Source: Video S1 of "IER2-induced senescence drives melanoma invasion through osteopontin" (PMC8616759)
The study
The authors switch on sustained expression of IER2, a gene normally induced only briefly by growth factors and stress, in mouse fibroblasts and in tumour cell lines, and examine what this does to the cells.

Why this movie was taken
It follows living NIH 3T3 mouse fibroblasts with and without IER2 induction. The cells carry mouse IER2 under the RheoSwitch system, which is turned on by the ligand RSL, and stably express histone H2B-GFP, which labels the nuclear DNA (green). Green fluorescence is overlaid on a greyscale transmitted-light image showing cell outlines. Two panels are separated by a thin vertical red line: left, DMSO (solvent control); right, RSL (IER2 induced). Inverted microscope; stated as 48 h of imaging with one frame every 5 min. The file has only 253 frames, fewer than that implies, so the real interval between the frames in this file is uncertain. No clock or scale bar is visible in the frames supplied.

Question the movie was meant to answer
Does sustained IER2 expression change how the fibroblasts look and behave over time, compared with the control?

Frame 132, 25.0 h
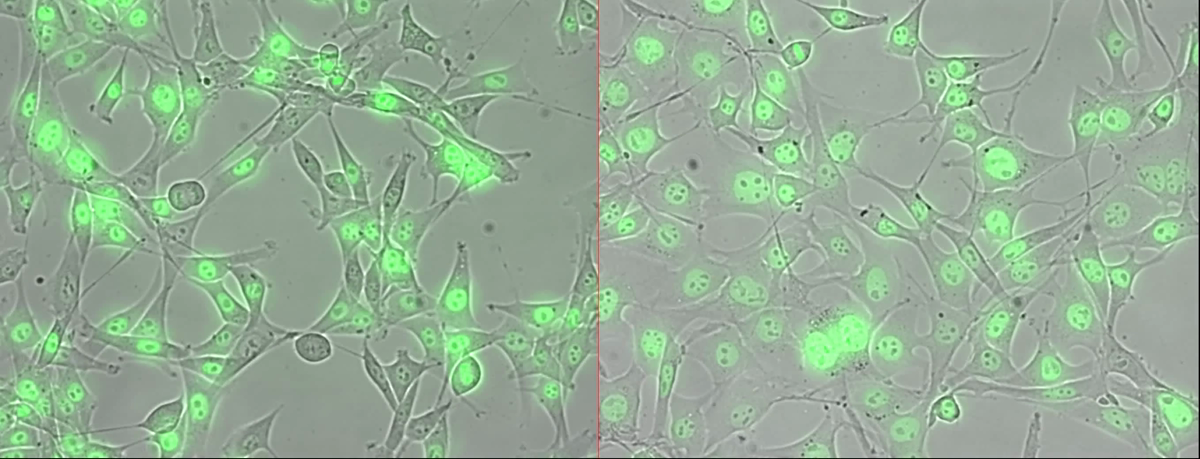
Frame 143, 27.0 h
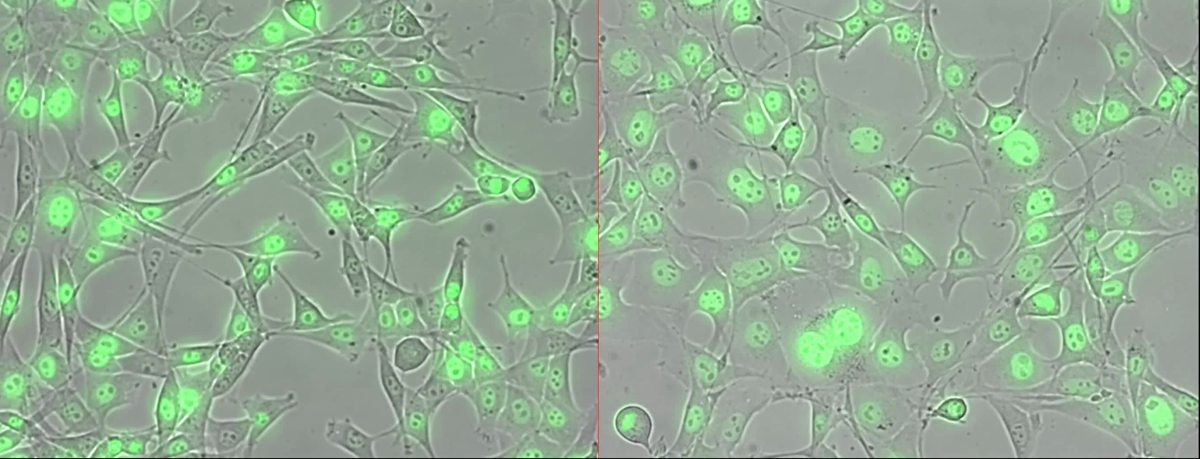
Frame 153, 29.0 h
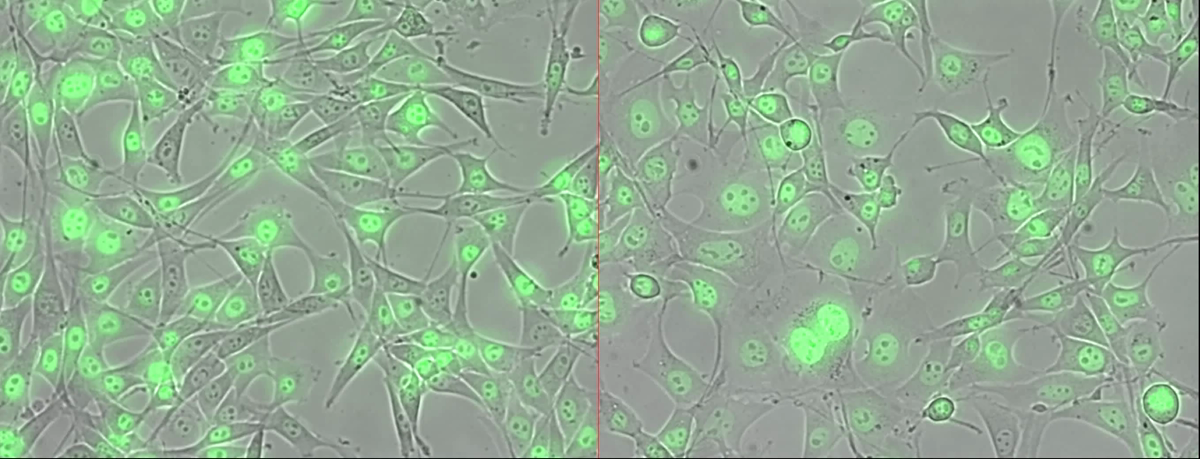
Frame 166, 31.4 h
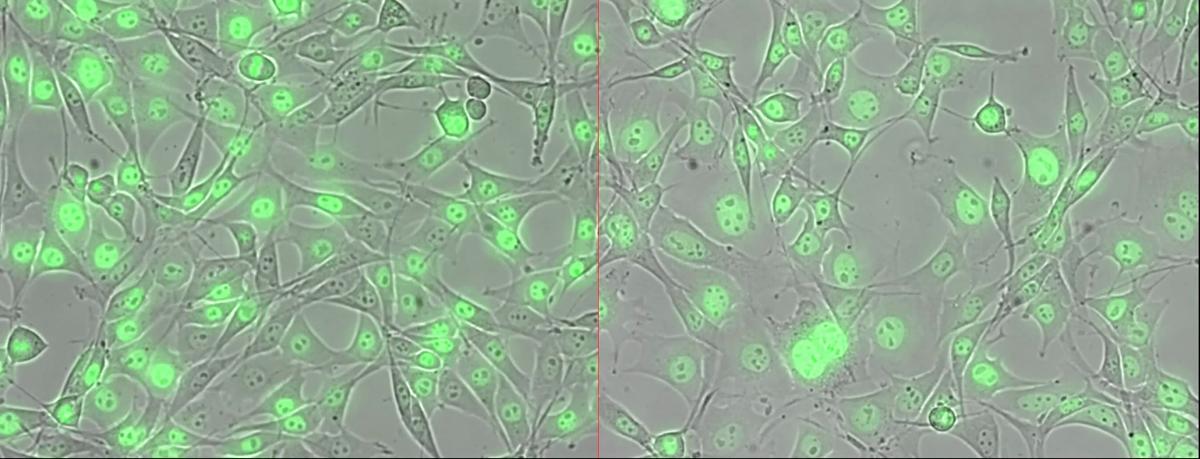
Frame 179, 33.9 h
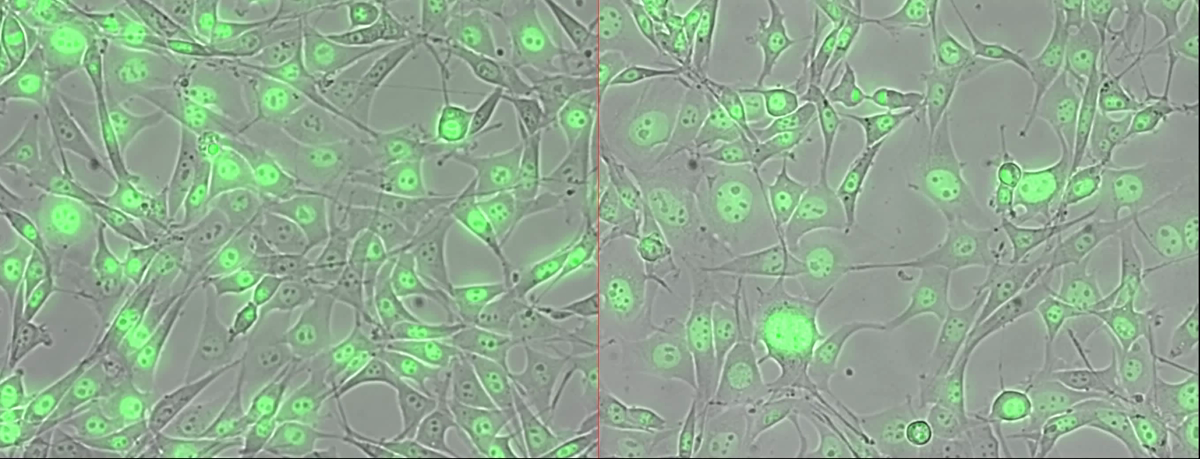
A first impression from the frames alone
RSL growth slows only after about one cell cycle, while some cells keep dividing. Seen: labelled nuclei go from about 25 (control) and 35 (RSL) at 0 h to similar numbers of 70-75 at 25 h, then to about 155 and 95 at 48 h. RSL mitoses continue to the last frames. The delay is roughly one doubling time. Inference: sustained IER2 may let cells finish a committed cycle and then act on the daughter generation, for example by raising the chance of leaving the cycle in G1. Slow IER2 accumulation, cell loss, emigration or conditioned medium would look similar. Counts are approximate and flat, dim nuclei are easy to miss.

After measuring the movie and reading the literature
After IER2, some daughter cells divide, others stop
In the single filmed field with IER2 switched on, cell divisions clearly run short only after about 37 hours, and among nine daughter cells that could be followed, four divided again about 18-20 hours later while five did not, three growing enlarged nuclei and two dying; whether IER2 causes this cannot be tested from this film.

What cannot be tested comes first. There is one field per condition, no second movie, no 3T3 control with RSL but without the IER2 construct, and no cell-cycle sensor. Control lineages were too crowded to score. So no statement here shows that IER2 is the cause.

The first reader saw IER2-expressing fibroblasts keep pace with controls to 25 h and then fall behind, and suggested that daughters leave the cycle in G1. The counts are right: 26, 74 and 156 labelled nuclei in the control, 35, 75 and 97 with RSL. The date is not. Because the panels start unequal, RSL growth was already lower by 25 h, and its curve bends at about 11 h. Net entry across the borders also added about 40 cells to the control and almost none to RSL.

Mitoses give a firmer date. Between 21 and 36.5 h, 35 RSL and 43 control candidates do not differ in rate. From 36.5 to 47 h there are 13 against 55, a shortage at every threshold (p <= 0.0002), even though some of the 13 are dying cells. RSL divisions may also come in a burst, a pause and a second rise: burst against pause is significant, but the second rise is not significantly above the pause (p = 0.11-0.30), so waves are a suggestion only.

Tracing daughters of first-burst divisions changes the reading in both directions. Of 31 starts, nine had a readable fate. Four divided again after about 18-20 h. Three stayed undivided for 37-40 h while nuclear area grew about two- to three-fold, and one sister pair stayed undivided for about 29-34 h and then died. So the daughter generation does not stop wholesale, but some of it does stop, as the reader guessed. The sample favours still, undividing cells and has no control count.

A stop in G1 is not shown. Enlarging nuclei, and the paper's bulk data with fewer G0/G1 and more G2/M and >4N cells, point away from it. The authors already describe senescence in a subset and faulty cytokinesis in this movie, without plotting growth or fates. Their B16 growth assay shows no significant RSL effect by 48 h.

The nearest paper I opened, on Ras-induced senescence (PMC4562906), shows a similar passage from continued, faulty division to arrest. What remains new is modest: a date for the shortage and nine fates in one field.

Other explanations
A. Reader's view, daughters leave the cycle specifically in G1. For: 5 of 9 readable daughters did not redivide (38, 39); p21 up in bulk (Fig 1i). Against: 4 of 9 redivided; 21-36.5 h rates not different (35 v 43); the three long non-dividers enlarged their nuclei 1.8- to 2.8-fold (38); bulk G0/G1 falls, G2/M and >4N rise (6). Daughter-generation stop in a subset ~0.5; specifically G1 ~0.15.
B. Chance synchrony in RSL: burst, pause, second rise. For: burst against pause significant. Against: pause against second rise p = 0.11-0.30; pause against control mostly not significant (37). As a contributor ~0.45, not established.
C. IER2 slows the cycle from about 11 h. For: RSL break at 11.0 h (8), after the ~6 h IER2 peak (6). Against: four redivisions at ~18-20 h. Main cause ~0.15.
D. Death or emigration. Two of nine followed daughters died and other dying cells are visible (21, 38, 39), but interior gain stays positive, border loss is small (19) and paper viability is unchanged (Fig S1c). Contributor; main cause ~0.1.
E. Failed cytokinesis. A few second-period divisions look abnormal or binucleating, including the giant cell at 34-36 h (17 and supplied frames); the paper proposes it (24). Contributor ~0.3.
F. Counting artefact. Dim early control cells are missed (2, 13), control immigration inflates the gap (19). Contributor; cannot alone give 156 against 97.
G. Ordinary 3T3 heterogeneity or contact effects unrelated to IER2: not excluded, because control lineages could not be scored; ~0.2.

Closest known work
Nearest opened: PMC4562906 (passages): H-RasV12 fibroblasts keep dividing at first, then lose DNA synthesis, and time-lapse traces multinucleate senescent cells to failed mitosis; same mixed course, different gene, scale of days to weeks. PMC8616759 (source, passages and figures): same cells, stochastic senescence in a subset, G2/M and >4N gain, cytokinesis defects. PMC10359942 (passages): after glucose withdrawal, cells finish the cycle and daughters choose division or quiescence through p21; a proven lineage version of the reader's idea in another setting. PMC5364389 (abstract only): mother-cell damage, p21, daughter G1 arrest. Left as new: only the dating of the late division shortage and nine individual fates in this IER2 movie. Searches for IER2 with growth or cytokinesis (25, 32) showed no other such study.

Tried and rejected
The two-wave claim of my first draft is narrowed: the second rise is not significantly above the trough. Wholesale rejection of a daughter-generation effect is withdrawn: forward traces found non-dividing daughters (37, 38). Whole-movie automatic lineages rejected: short or swapped tracks (15, 29). First border-flux table had an end-of-movie error in the last window (15), replaced by a check. Integrated GFP as DNA content rejected for clipping and focus spikes (8). Early control mitosis rates unreliable because many cells are dim (13). Rounded RSL cells not taken as mitoses (21); two late candidates proved to be dying cells (38). Control traces not scored (38). Sister identity of two other traced pairs was not clear (39). A check failed on a syntax error.

